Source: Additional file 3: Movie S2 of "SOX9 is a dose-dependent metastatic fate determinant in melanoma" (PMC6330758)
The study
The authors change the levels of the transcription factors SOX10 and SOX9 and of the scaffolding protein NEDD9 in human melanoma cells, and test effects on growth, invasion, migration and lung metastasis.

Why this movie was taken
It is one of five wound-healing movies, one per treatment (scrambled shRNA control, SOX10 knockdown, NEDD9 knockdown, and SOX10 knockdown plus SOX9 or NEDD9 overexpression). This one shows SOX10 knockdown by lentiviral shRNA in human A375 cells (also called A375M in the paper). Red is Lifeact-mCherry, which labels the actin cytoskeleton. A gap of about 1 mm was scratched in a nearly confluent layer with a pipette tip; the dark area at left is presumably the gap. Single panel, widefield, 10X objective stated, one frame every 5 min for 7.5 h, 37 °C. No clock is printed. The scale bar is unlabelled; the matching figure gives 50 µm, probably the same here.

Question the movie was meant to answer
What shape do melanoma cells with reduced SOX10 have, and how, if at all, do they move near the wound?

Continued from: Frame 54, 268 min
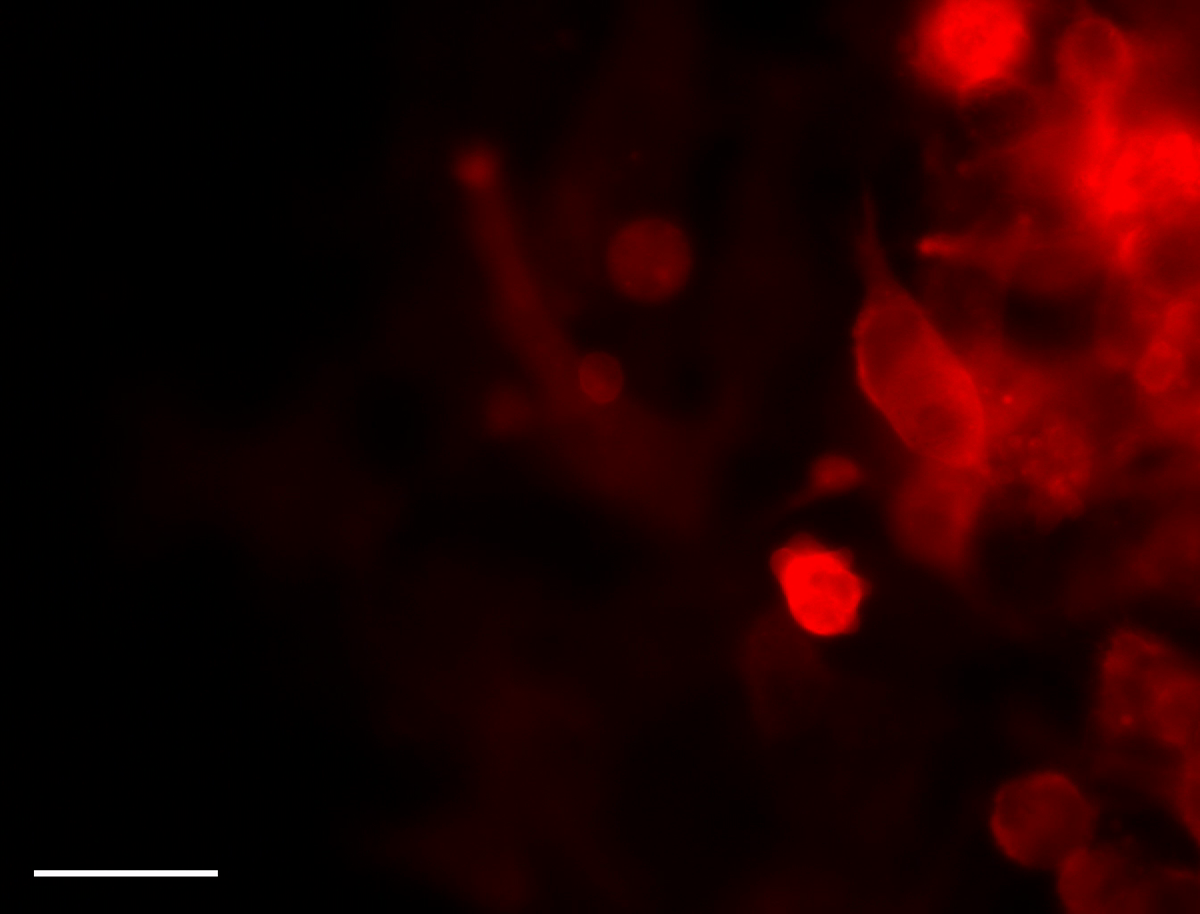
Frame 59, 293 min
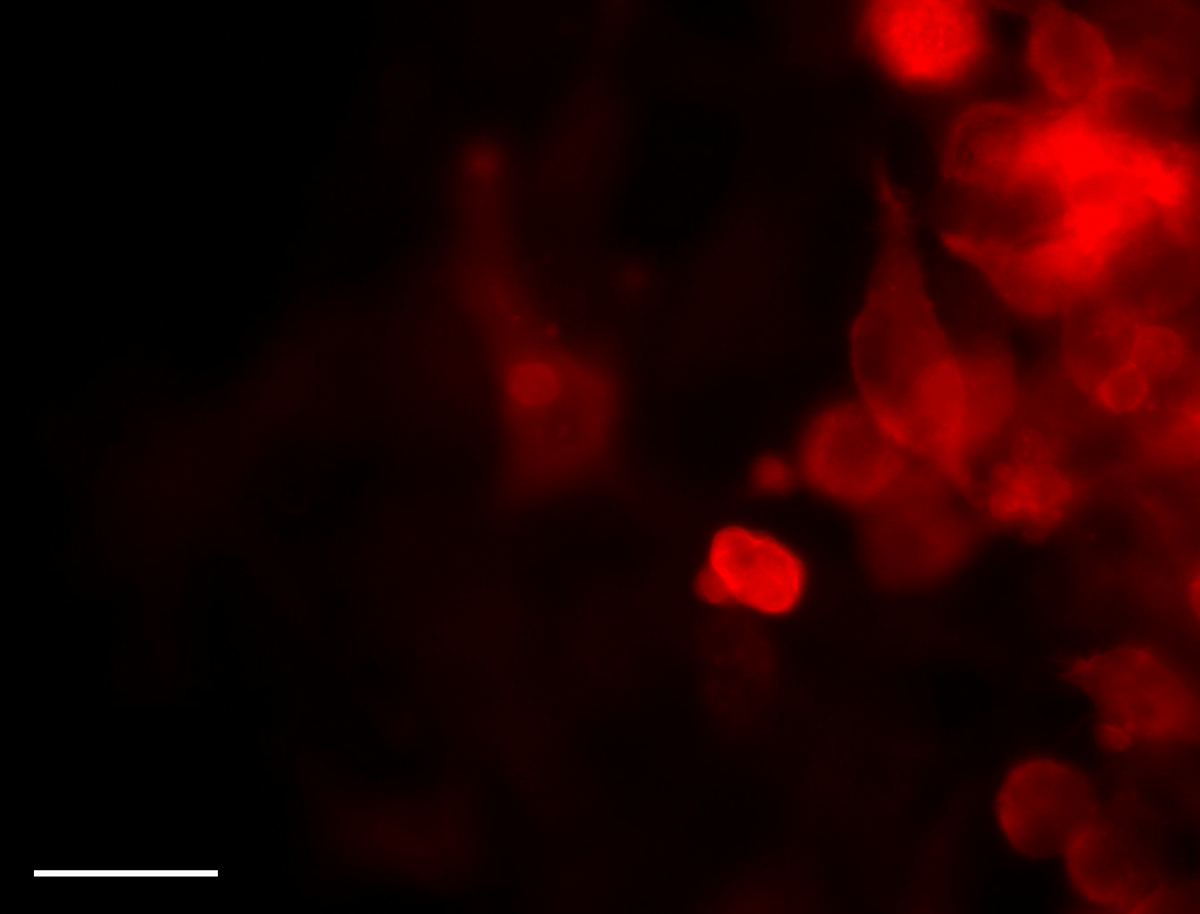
The cells near the wound are adhering and letting go in cycles, and the clearest displacement behind the leader comes where a rear releases behind a held front. In the dim margin, the cell with the actin-rich tip keeps that tip almost still while its rear withdraws about 20 µm, mostly from 283 to 293 min, shortening it into a broad block. Myosin-driven retraction fits this. Beyond it, the faint leading cell slows but still gains roughly 13–25 µm, broadens, and by 283–293 min sends a new process along the margin, so it is turning as well as advancing.

The spindle grows pointed at both ends and dims, probably by flattening, but hardly advances. The angular cell beneath it rounds again by 278 min, so the re-adhesion I described was temporary. Another round cell comes into view alongside it; I see no cleavage furrow, so emergence from underneath is likelier than division.

The knobbly cell smooths by 283 min, shifts nearly 20 µm gapward, then pushes out one bleb on its wound side by 293 min, favouring live contractile activity over a corpse. The small knob travels about as far while its gapward tail fades from view, perhaps carried by an unseen flat cell.

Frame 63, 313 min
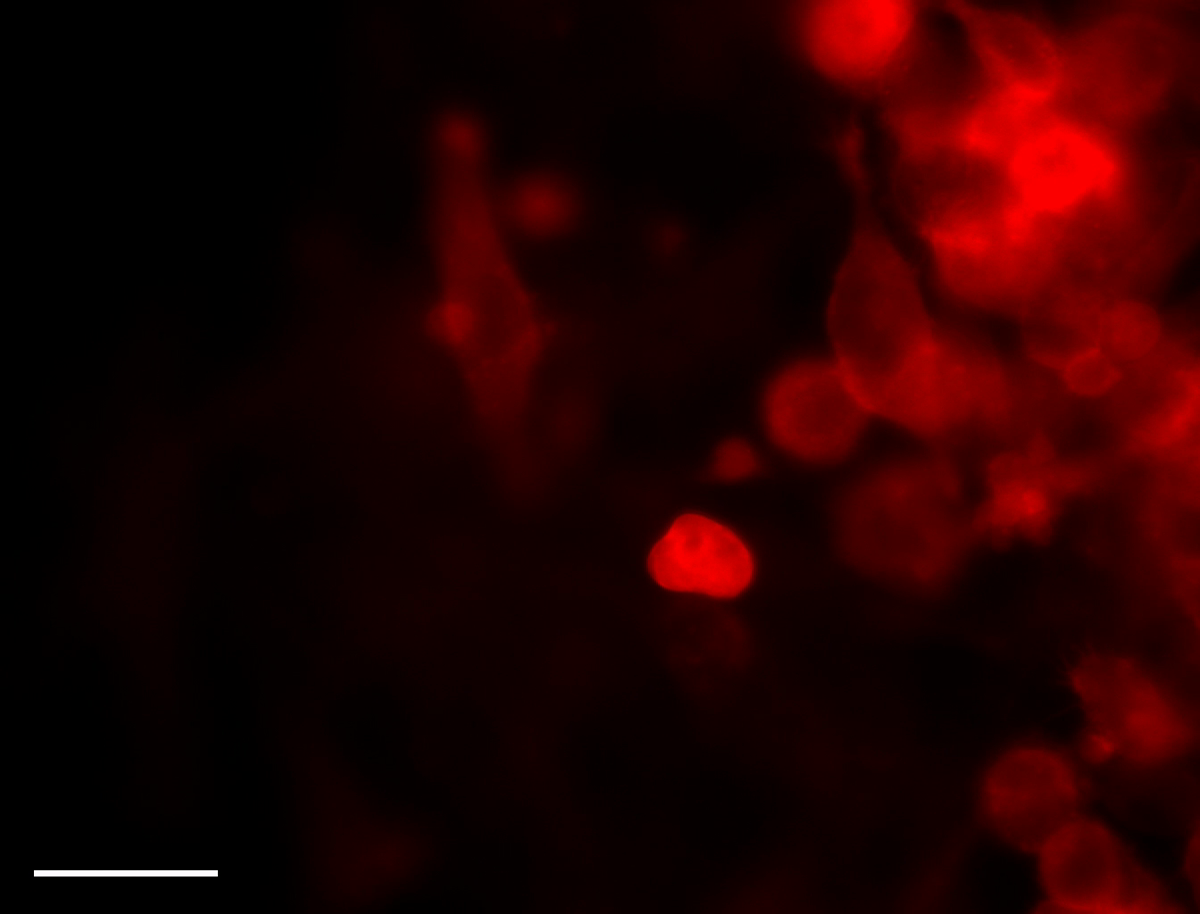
The margin cells are polarising and resetting their shape more than advancing into the gap. In the dim margin, the block-like cell narrows to a spindle with a tapering tail, mostly by 308 min, while its actin-rich tip moves about 9 µm and thickens. Its sides and rear are therefore contracting behind a front that still holds, continuing the earlier rear withdrawal.

The other spindle loses its rear point by about 303 min and becomes a teardrop again, moving 10–15 µm, chiefly along the margin. This fits rear release without steering toward the wound.

The knobbly cell takes its wound-side bleb back into the body by about 303 min and moves steadily, about 15 µm gapward. That would suit bleb-based amoeboid movement, but the flat cell beneath shifts about 11 µm, so carrying remains possible. Its round neighbour travels similarly without spreading.

A blurred sphere enters and runs along the margin at 4–6 µm/min, probably a loose cell or fragment.

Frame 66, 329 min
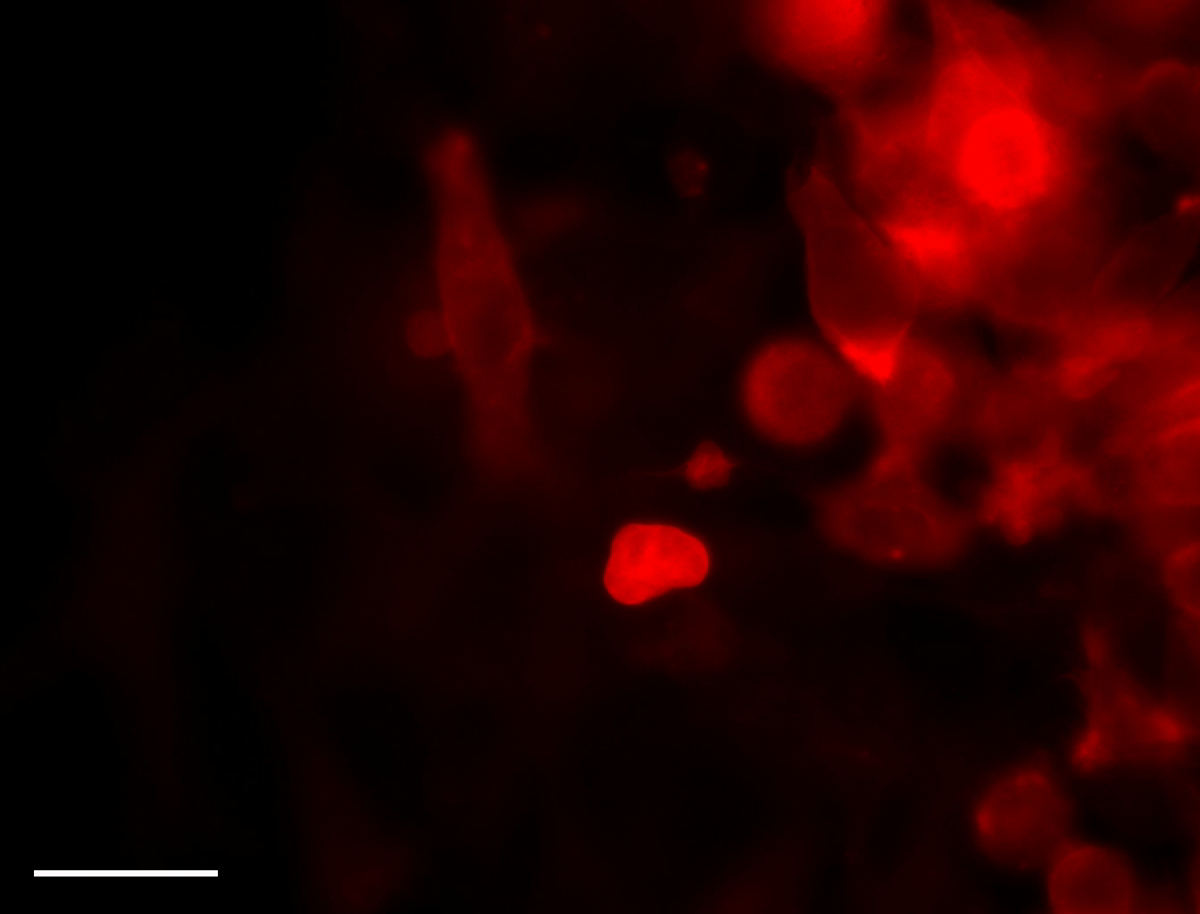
The margin cells are re-forming contractile poles and adhesive corners, but little of this becomes advance into the gap. The teardrop cell keeps its process until 324 min, then by 329 min its tip is shorter, blunter and forked, while actin gathers in a wedge at the opposite pole, which rises about 7 µm. A contracting, uropod-like rear fits, though overlap with the cell behind, or refocusing, may brighten it.

Deeper in, a spiky cell is drawn between 324 and 329 min into a concave triangle with actin-rich corners, as expected when tension pulls between discrete adhesions. The blurred round cell beneath the teardrop turns angular, then flattens, joined by a neck to a rounder body above; I cannot tell contact from overlap.

The knobbly cell bends into a bean and moves about 12 µm gapward, again outpacing the faint cell beneath (about 8 µm), which weakens simple carrying. The small knob shows fine threads on both its gapward and its inward side by 329 min, so either could be a tether. The dim spindle barely moves. The faint leading cell, now long and lying along the margin, stays joined to the sheet by a thin bridge.

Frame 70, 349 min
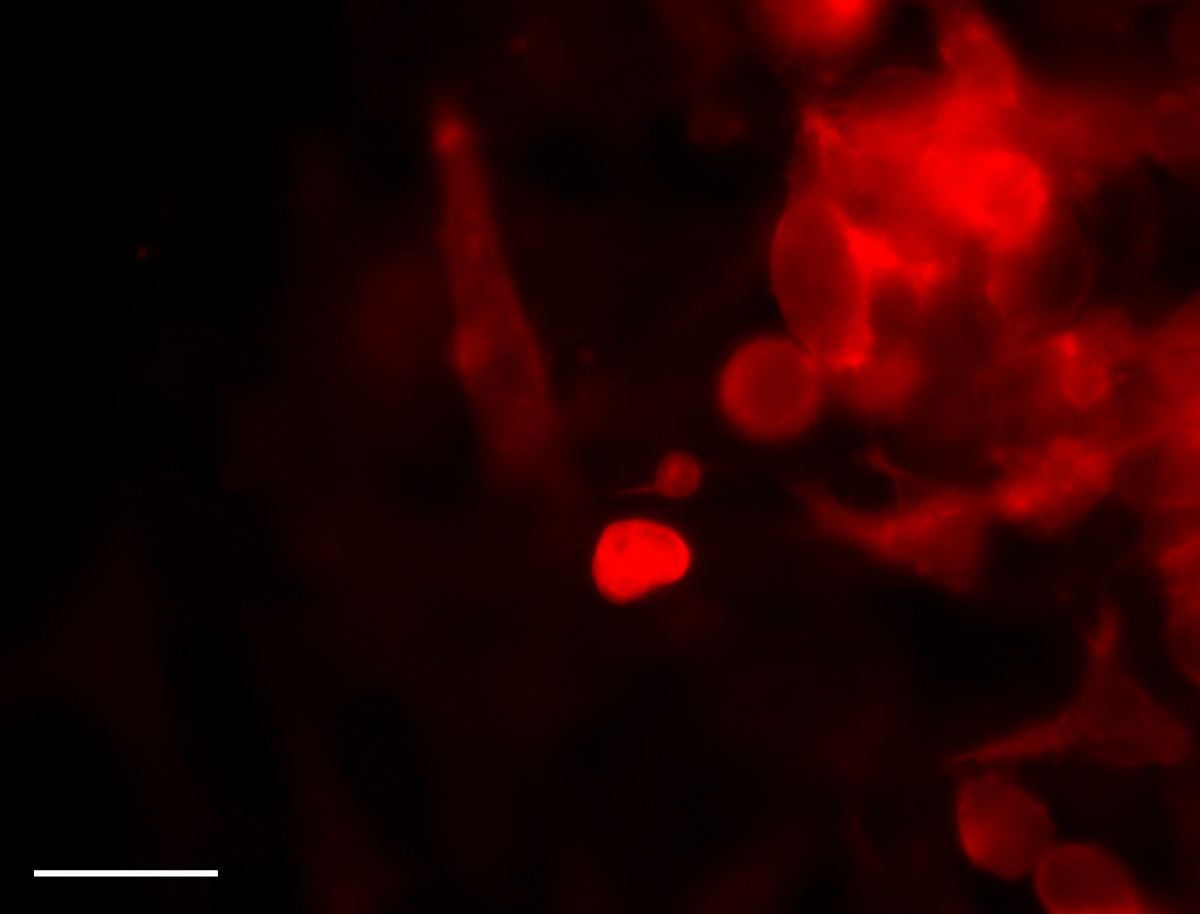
The cells behind the margin are turning contractile tension into narrow protrusions and broken contacts, while the faint leading cell breaks away from the sheet. The concave triangular cell drives an actin-rich process about 30 µm toward the gap, mostly after 339 min, at roughly 2–3 µm/min while its body holds back. Actin assembly clearly persists, but whether this tip adheres remains to be seen.

The flattened cell's neck parts by 339 min, leaving an actin-rich bead on a thin stalk that then folds back, so the join I was unsure of was probably real contact. Freed from it, the cell stretches into a pointed, concave shape, as traction between separate adhesions would produce.

The teardrop's bright wedge disperses by 339 min, weakening the stable uropod reading. Its body shifts about 10 µm gapward and it regains a frayed upper process, while actin builds along its inward side.

The knobbly cell slows to about 4 µm. The small knob travels about 9 µm, with a strong thread ahead and a fainter one behind. The dim spindle narrows but barely advances. Beyond it, the leading cell's bridge is no longer visible by 349 min, and the elongated cell slides about 30 µm along the margin, as a single crawling cell would.

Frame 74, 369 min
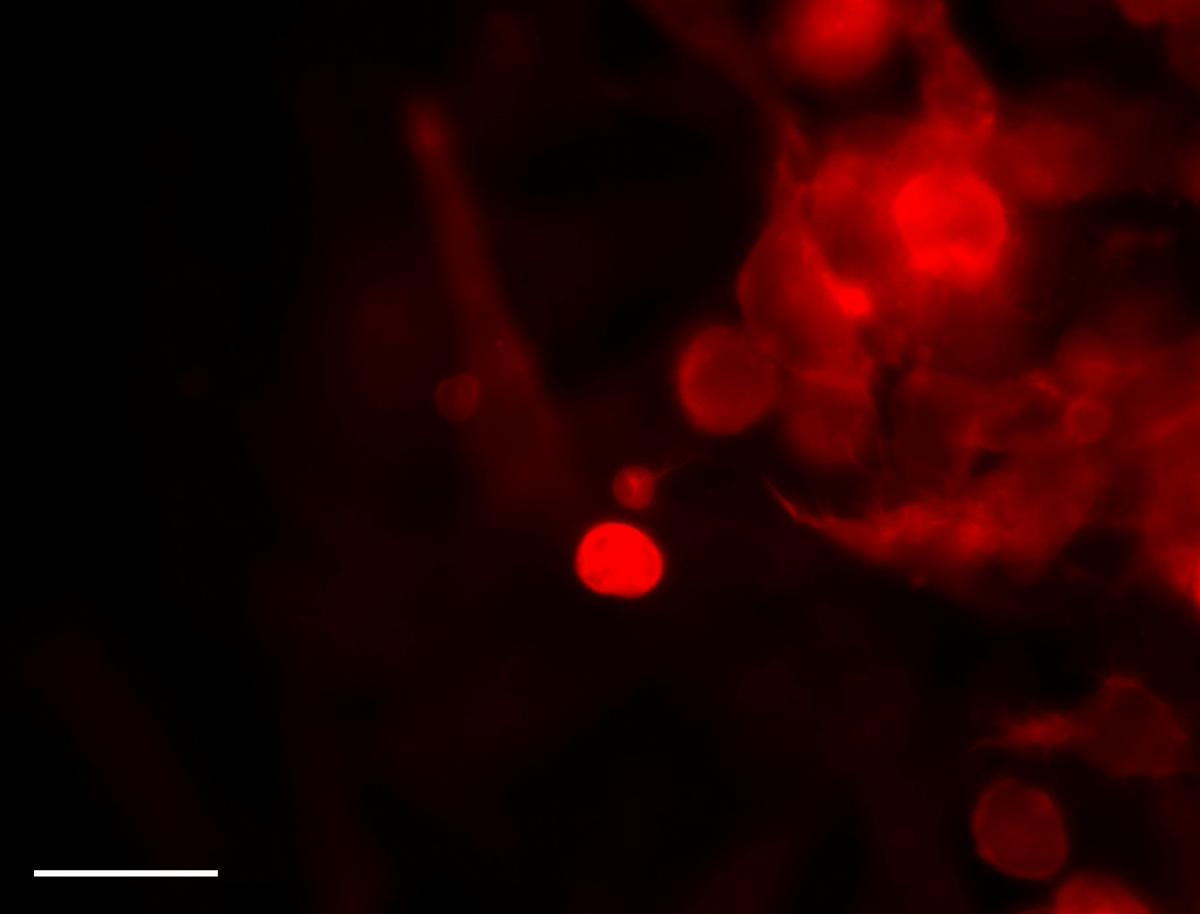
The margin cells are exchanging adhesive corners for rounder bodies, while slow gapward drift continues. The concave triangular cell draws in its upper corner by roughly 15–20 µm and rounds up; its gapward process stops gaining ground, shortens slightly and frays. That tip therefore probably failed to hold enough traction to pull the body forward.

The flattened cell beneath the teardrop instead sharpens its leading point into an actin-rich bundle, reaching about 10 µm farther gapward with fine spikes along its lower edge. This fits new filament assembly, although better focus contributes by 369 min.

The teardrop and its round neighbour shift about 9 and 12 µm gapward without a clear leading lamellipodium, while actin along the teardrop's inward side condenses into a compact focus.

The knobbly cell rounds into a smooth sphere and moves only about 6 µm. The small knob travels about 12 µm; its gapward thread fades and by 369 min the inward one is the clear one, so a tether behind it is now likelier. The small sphere that has stayed beside the dim spindle since about 303 min separates more clearly from its outline, so it is not a transient bleb. The faint leading cell slides another 30 µm or so along the margin and partly leaves view, without widening the sheet behind it.

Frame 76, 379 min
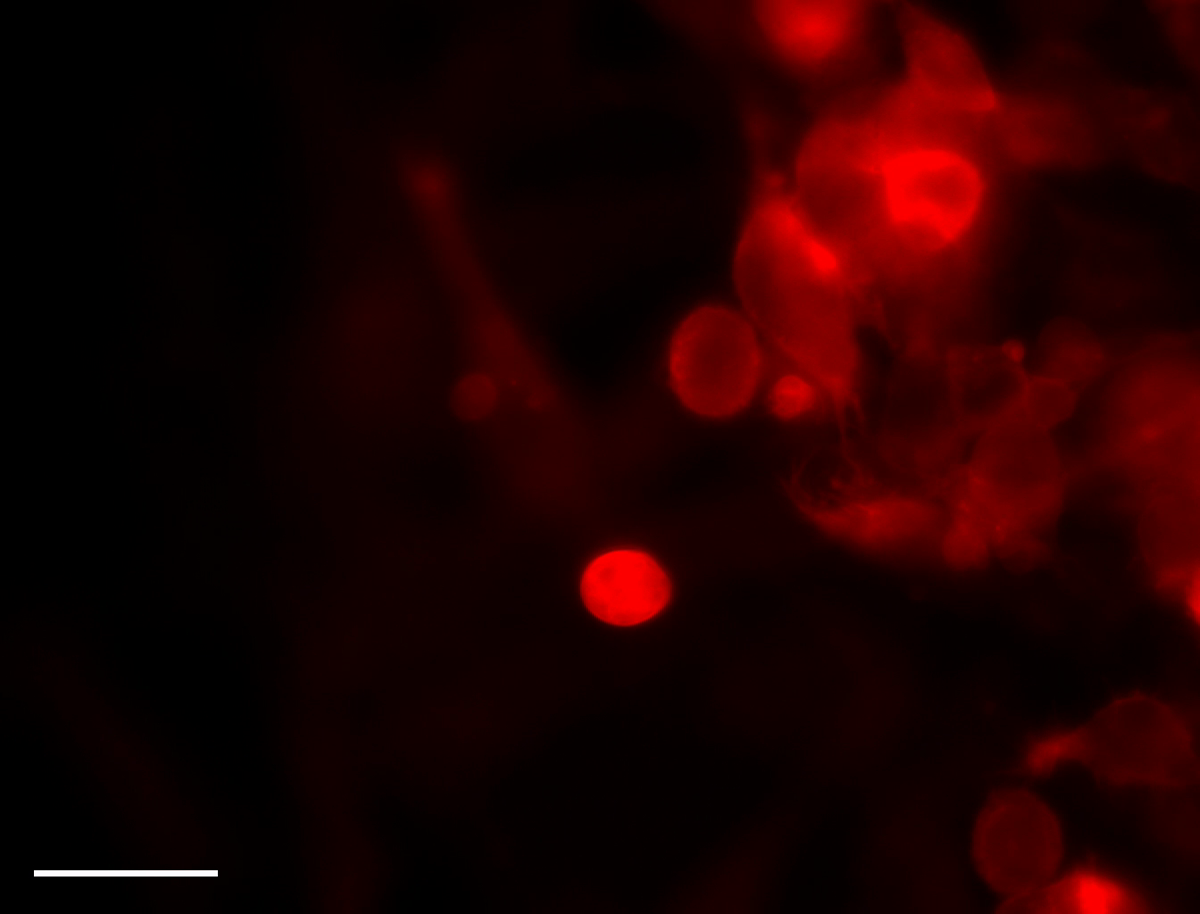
The cells are giving up several of their protrusions at once, showing that tension in them exceeds what their adhesions can hold. The small knob reverses sharply, running about 33 µm back toward the cells behind by 374 min and another 16 µm by 379 min, along the line of its trailing thread. Elastic recoil of a taut tether fits this, whereas simple drift would not explain the path; the thread was therefore probably still anchored.

The dim spindle's actin-rich tip pulls back about 18 µm, mostly by 374 min, so the front I described as holding has now slipped or released. The triangular cell withdraws its process about 15 µm into a blunt, actin-dense stub, confirming that it never became a productive front. The flattened cell's sharp bundle curls by 374 min and frays into curved whiskers, while rounded lobes form behind.

The teardrop instead lengthens along the margin, with fine fibres at its lower end. The knobbly cell stays smooth and stops advancing gapward, sliding about 8 µm along the margin.

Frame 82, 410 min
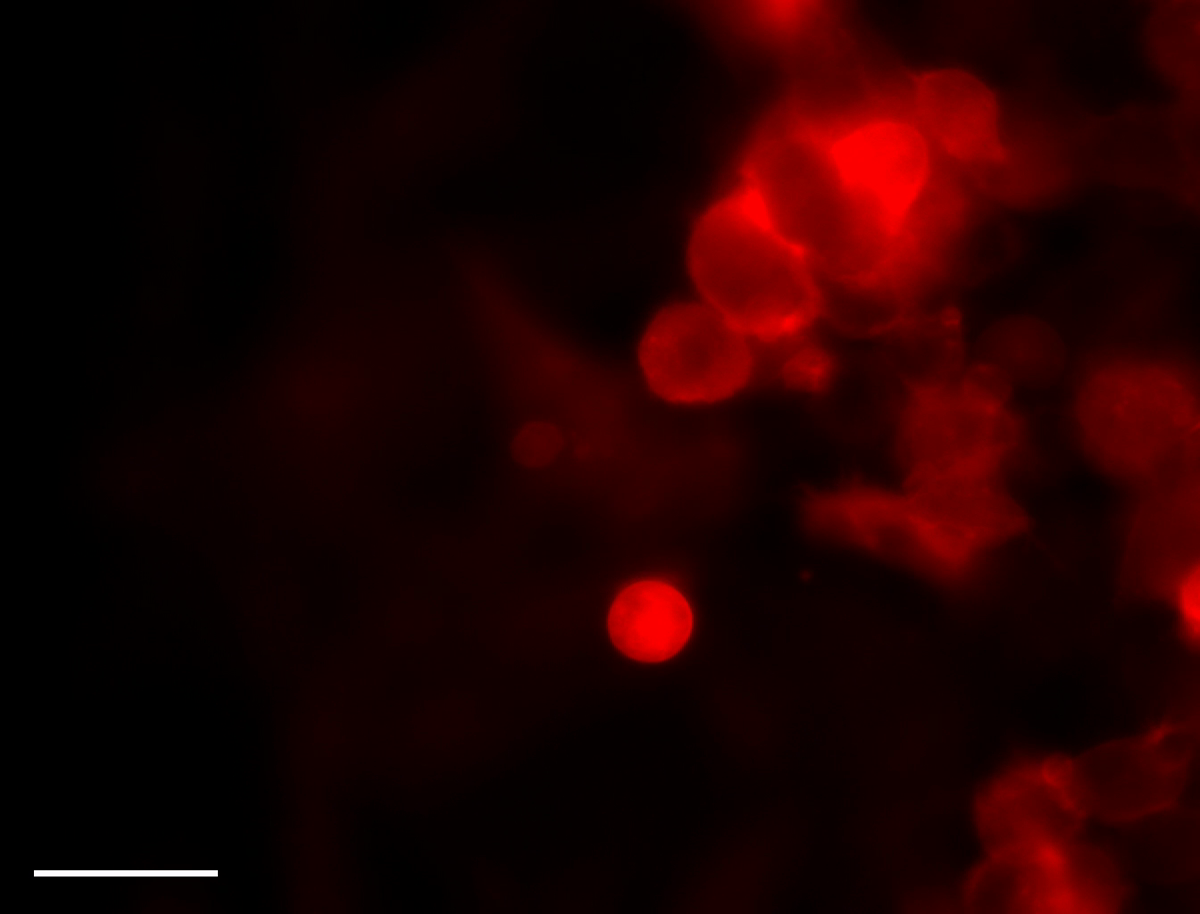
The melanoma cells nearest the gap are mostly rounding and losing ground, while one very faint cell spreads past them. The teardrop draws in its lower fibres, tapers until 404 min and is nearly round by 410 min, with actin concentrated at its lower edge and where it abuts its inward neighbour. Cortical contraction after adhesion release fits. It still shifts roughly 14 µm, partly gapward, perhaps moving with its neighbours.

The dim spindle's tip withdraws another 20 µm or so. The small sphere beside it travels inward about as far, so the two are probably attached. The knobbly cell slides about 14 µm along the margin by 394–399 min, then turns back and inward, so it no longer tracks toward the gap.

The flattened cell straightens its frayed whiskers into a gapward point by 399 min, then blunts it, another protrusion that fails to persist. The small knob barely moves until about 389 min, as expected once tether tension is spent.

From about 394 min, a faint tapering edge pushes tens of micrometres into the gap, again making the dimmest cells the main invaders.

